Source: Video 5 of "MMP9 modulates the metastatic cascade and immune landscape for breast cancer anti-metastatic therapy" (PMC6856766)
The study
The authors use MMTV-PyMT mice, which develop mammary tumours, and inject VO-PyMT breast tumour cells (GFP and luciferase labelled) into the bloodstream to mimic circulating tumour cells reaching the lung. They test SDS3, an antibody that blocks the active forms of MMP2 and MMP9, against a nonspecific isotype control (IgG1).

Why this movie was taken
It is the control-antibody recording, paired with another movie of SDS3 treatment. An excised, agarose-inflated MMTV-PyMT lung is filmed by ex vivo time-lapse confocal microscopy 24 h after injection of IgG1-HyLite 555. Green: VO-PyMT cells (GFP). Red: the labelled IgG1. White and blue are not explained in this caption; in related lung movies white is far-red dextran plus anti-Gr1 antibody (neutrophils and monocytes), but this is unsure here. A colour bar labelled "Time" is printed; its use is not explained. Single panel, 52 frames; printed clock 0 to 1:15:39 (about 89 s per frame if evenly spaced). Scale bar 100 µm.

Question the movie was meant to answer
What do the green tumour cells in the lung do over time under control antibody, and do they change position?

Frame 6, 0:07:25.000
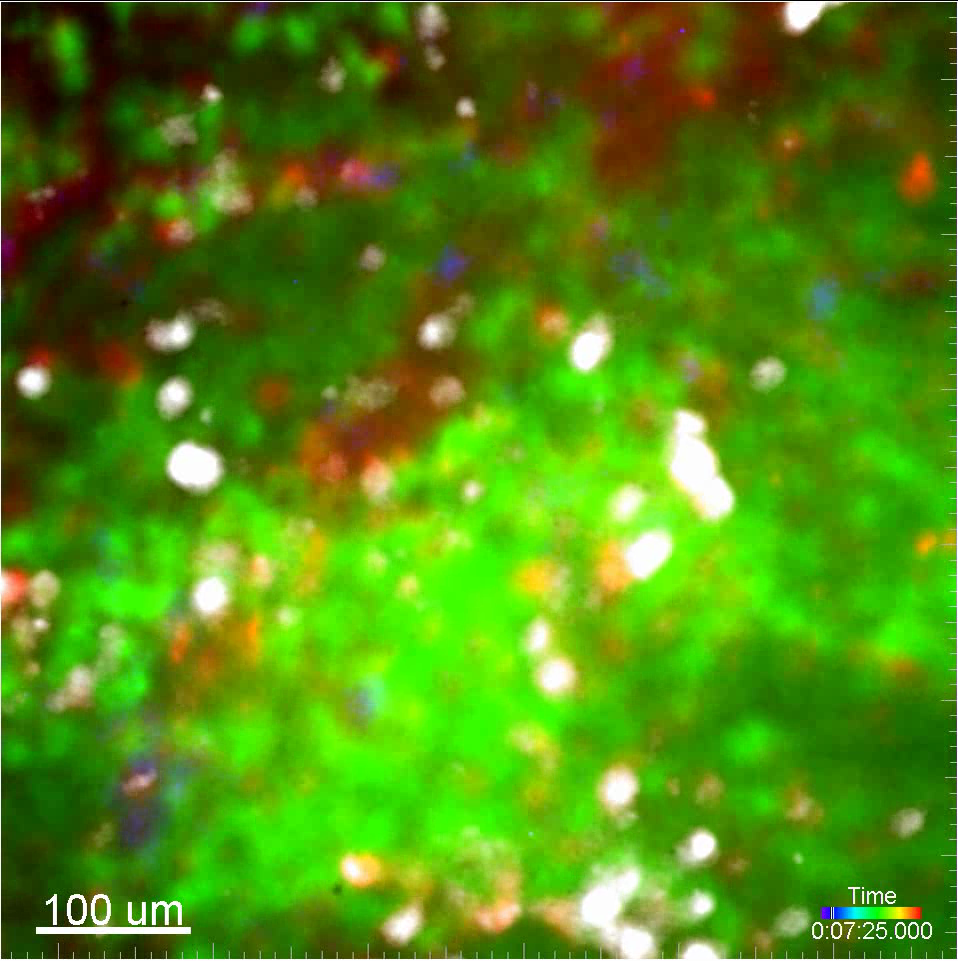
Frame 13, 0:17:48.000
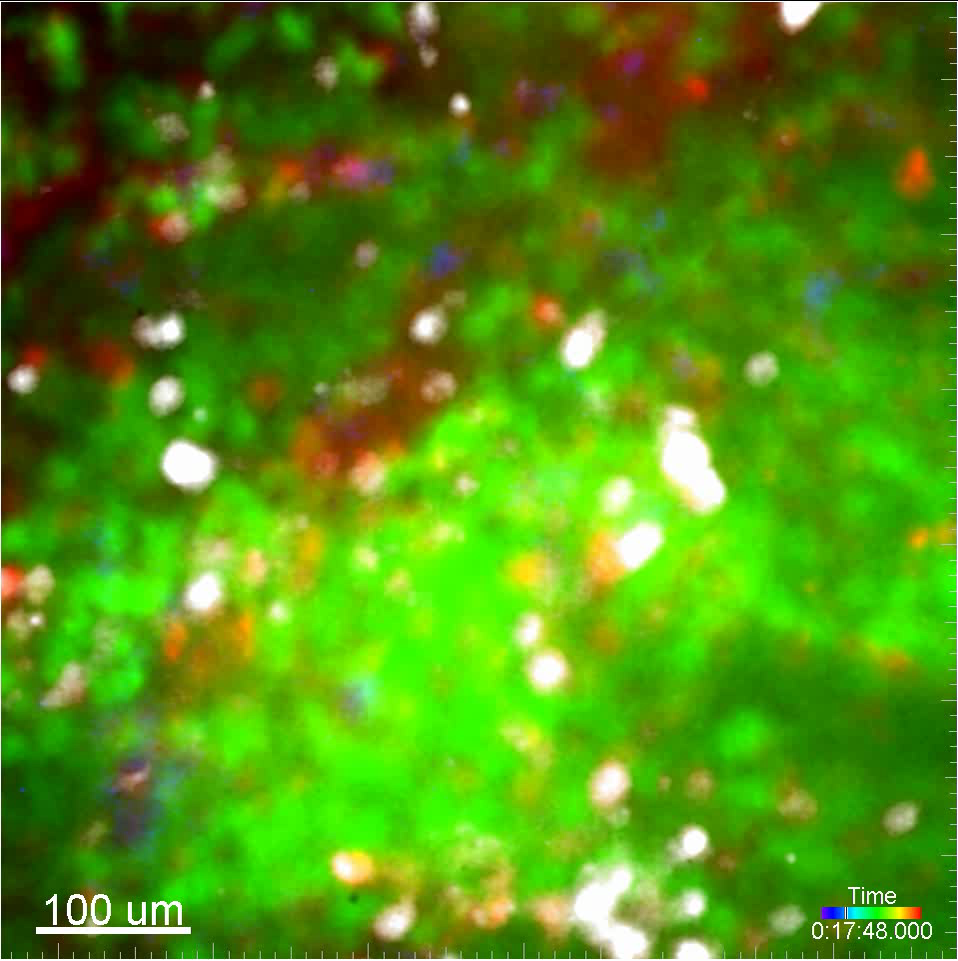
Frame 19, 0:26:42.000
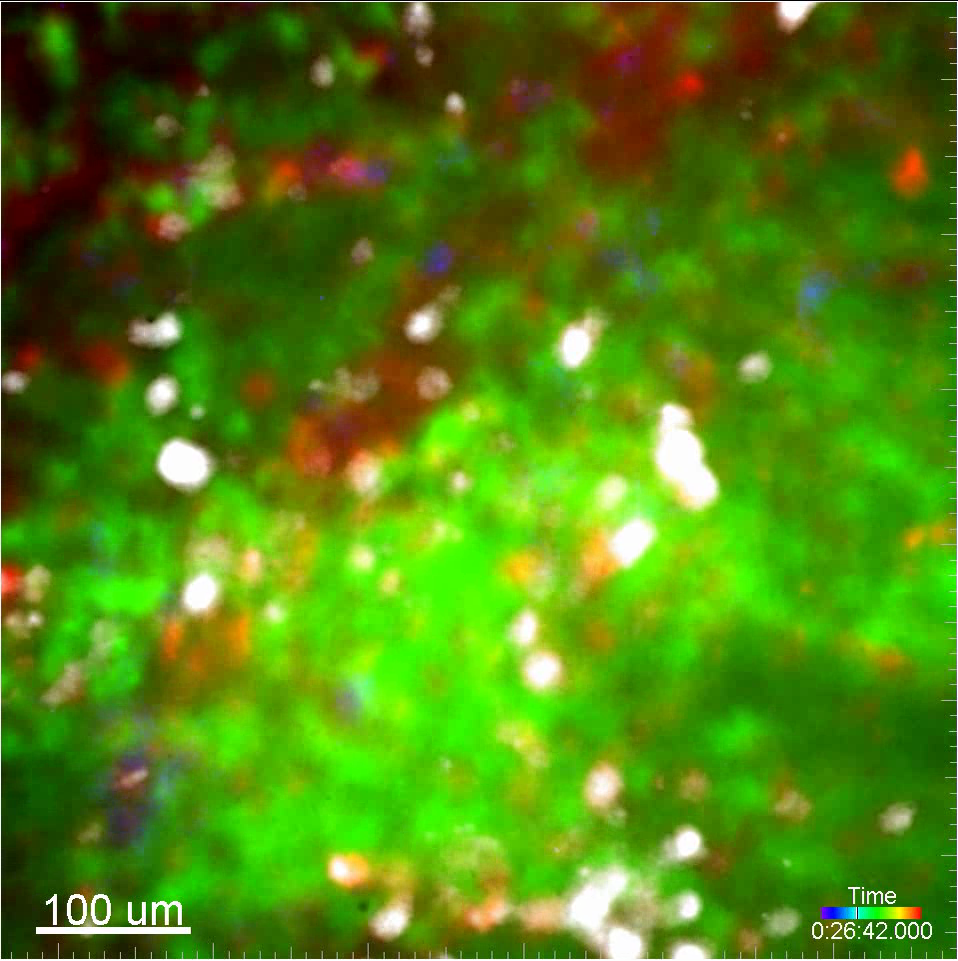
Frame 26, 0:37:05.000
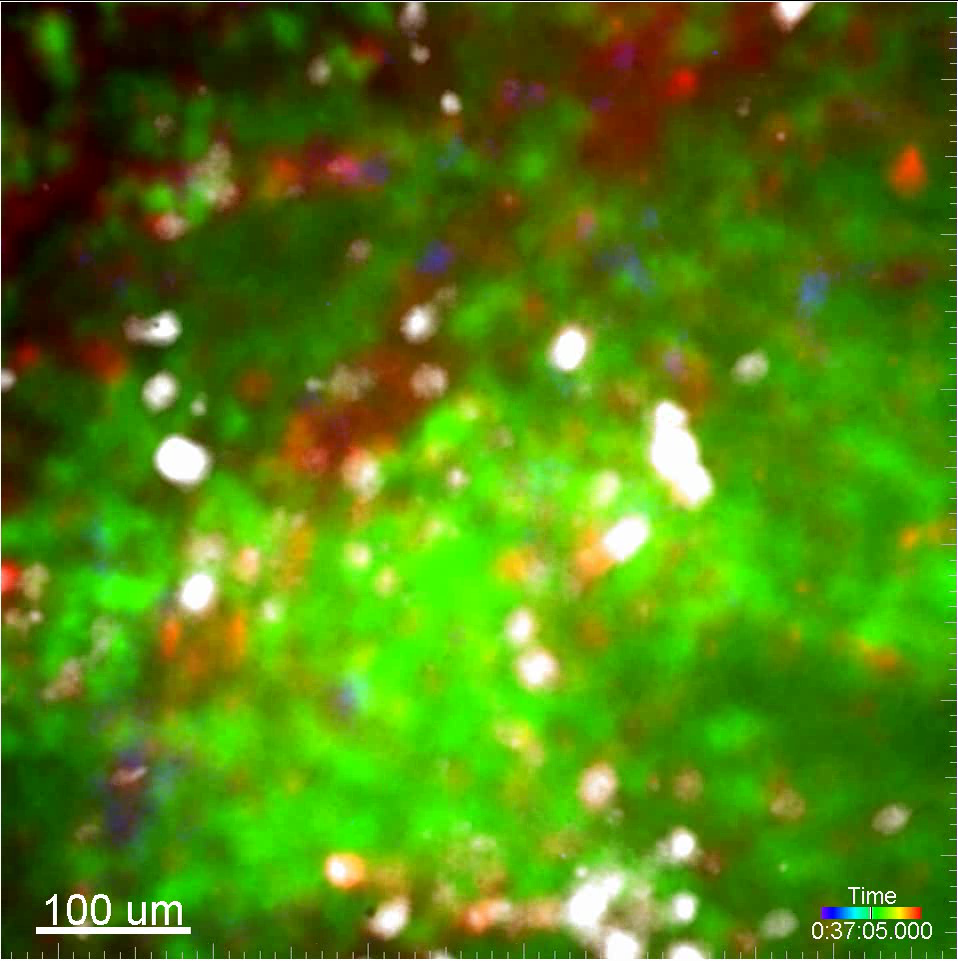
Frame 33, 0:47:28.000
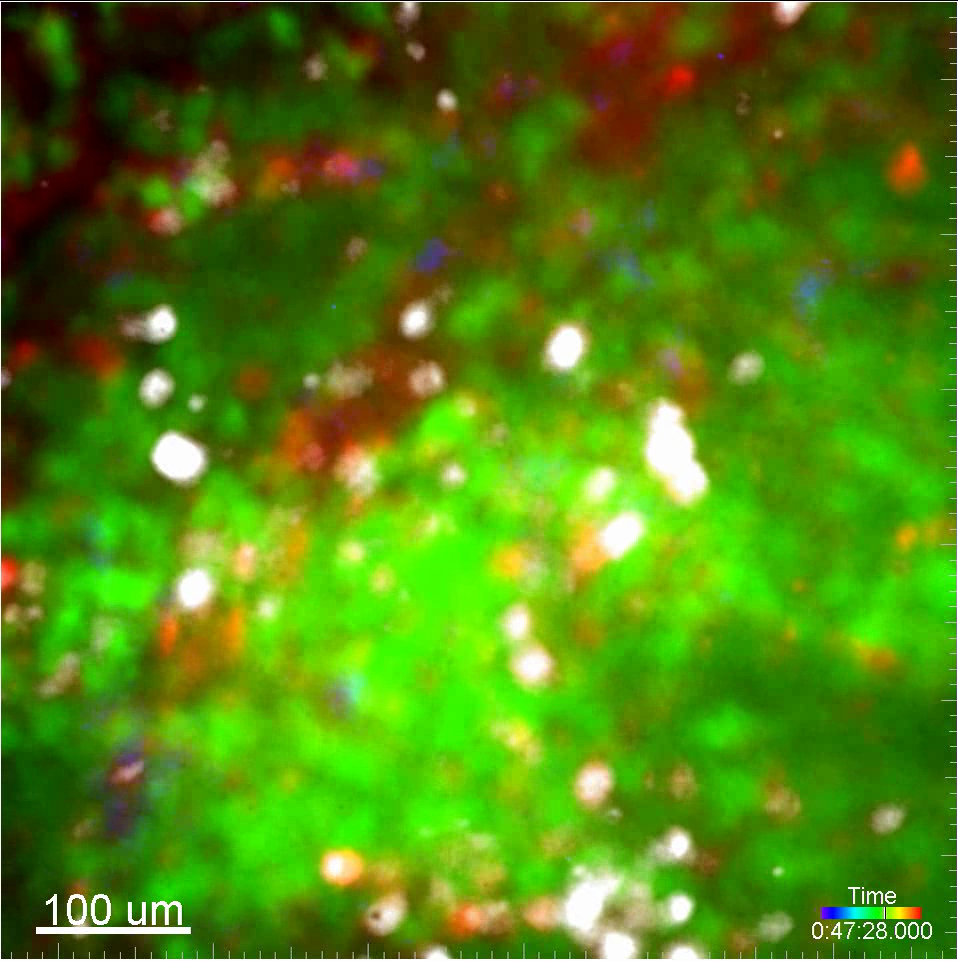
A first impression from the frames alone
A GFP-positive column gives way to a compact body that travels about 80 µm away from the colony in about three minutes. Seen: GFP fills a roughly 60 µm column at frame 18. It gives way to a compact body by frame 21, and similar bodies lie farther outward at frames 22 and 23 while the neighbouring rounded bodies stay still. Inference: one tumour cell or fragment was held in a narrow channel, shortened and then released, or several cells passed in file. The apparent 25-30 µm per minute is fast for matrix-cutting invasion, so deformation followed by passive carriage is the simplest idea. If real, tumour material can be mobilised from a colony margin even without circulation.

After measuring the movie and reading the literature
Green bodies file outward from a lung tumour
In one lane of one excised mouse lung, about three cell-sized green (tumour-labelled) bodies travel outward from a tumour colony along roughly the same path at about 4 to 40 micrometres per minute; what they are and what moves them is untested, and the source paper marks outward movement in this field with arrows but gives no track or speed.

Two things cannot be tested here: what the lane is, and what drives the motion. There is no wall label, no flow tracer, and one frame every 89 s. The one test of a shared push that could be run did not support it (r=0.66, p=0.16).

What is seen is this. The lung is excised and agarose-filled, so no blood is being pumped. Beside three white bodies at the colony's left edge lies a narrow lane. From about frame 9 to 20 a green column up to some 60 µm long occupies it and creeps outward. At frame 21 a bright body about 20 µm across appears at the colony end; at 22 and 23 it lies 43 and 80 µm farther on, and by 24 it is gone. Neighbours step about half a micrometre or less and red and blue stay flat. The reported 80 µm in three minutes is right.

The first reader's preferred story needs correcting. The frame-21 body sits about 60 µm behind the column's last centre while a remnant is still ahead, so the column did not simply shorten into it. Bodies in file, the reader's second option, fits better. A fainter train of about two bodies follows at frames 27 to 37. Linking blobs without the drawn lane also gives outward chains longer than expected by chance: 12 frames with generous links, 6 with strict ones (p=0.003). The two methods link different frames and one statistic was negative (p=0.27), so the exact identity of these bodies is uncertain. The count is about three bodies, one lane, one lung.

Carriage and self-propulsion are almost equally likely. Tumour cells in living lung are reported as nearly immobile, which favours carriage or another cell type; lung lymphatics carry leukocytes loaded with tumour material, and sister experiments here use green myeloid cells.

In the SDS3 movie, 18 of 18 brightenings were white-cell flicker and directional chains were at chance. That agrees with the paper's contrast, but with one field each it cannot show a drug effect.

Figure 5F already places arrows labelled migrating cells on this field, one parallel to this lane, without track or speed. Tumour cells moving in vessels of excised lung have since been described (PMC7661932). So the event is real, partly in the paper, and a new case of a known kind. Its value is a caution: movement called migration here may be partly passive. Faster z-stacks with vessel and lymphatic labels, beads and a fixed lung would decide.

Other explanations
1. Self-propelled fast cells: amoeboid tumour cells, or leukocytes that are green. For: most second-train steps, 4-17 µm/min, are in a leukocyte-like range (established knowledge); leukocytes carrying tumour material are reported in lung lymphatics; sister experiments in this paper use c-fms-EGFP mice in which green marks myeloid cells, though the key for this field says green is PyMT-VO GFP. Against: 19-24 µm width, no red or white signal, but Gr1-negative cells would lack white too. 0.40.
2. Separate still structures passing through focus. For: hazy image, 89 s sampling, other green flickers in the field; the bright body is seen in only 3 frames. Against: neighbours unchanged; path-free chains longer than any shuffle. 0.08.
3. One cell held, shortened, released. Against: the f21 body is about 60 µm behind the column while a remnant remains. 0.1 as a detail.
4. Drift, splice or duplicate frames: slow drift only, about 20 x 38 px in all; no duplicates. 0.01.
5. MMP-dependent matrix invasion: speed argues against it; inhibitor contrast is one field each. Under 0.05.

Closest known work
Nearest: PMC7661932 (opened): ex vivo live confocal of mouse lung lobes with A549-mCherry tumours; motile tumour cells in established nodules, intravasation, and active movement of tumour cells within a blood vessel over about 3 h 19 min. Same: excised lung, tumour cells moving, including in a vessel. Left as new here: about three bodies following one outward path from a colony edge, with a 27 µm/min transit.
PMC11837973 (opened): melanoma fragments and leukocytes loaded with tumour material in lung lymph flow; leukocytes 25-500 µm/s in inflamed lung. Differs: living ventilated lung, far faster.
PMC8811052 (opened): breast tumour cells in living lung largely immobile; a contrast.
PMC9072532 (opened): MCF-7 cells pushed through capillary-sized channels at low pressure act as droplets or become adhesive; in vitro.
PMC13197843 (abstract only): tumour clusters break up at capillary bifurcations, in vitro.
The source, PMC6856766, already marks outward movement in this field (Fig 5F).

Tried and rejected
Shared push: step correlation r=0.66, p=0.16, dropped as evidence. Whole-tissue jolt at the bursts: none; the 0.8-1.7 µm steps of the white bodies come at f38-39, after them. Drift and duplicates: drift only. Red/blue bleed or white-cell flicker: not in the bright body, but it explains 18 of 18 V6 events. Held-and-released single body: contradicted by position. Lower-lane cross-correlation as proof of the second train: p=0.27. Drawn-lane circularity: checked with path-free linking. Absolute-threshold V5/V6 counts are unfair because V6 is dimmer, so synthetic bodies were used. Other flickers near (y160,x527) and (y373,x557): weak chains only, p=0.03-0.06.

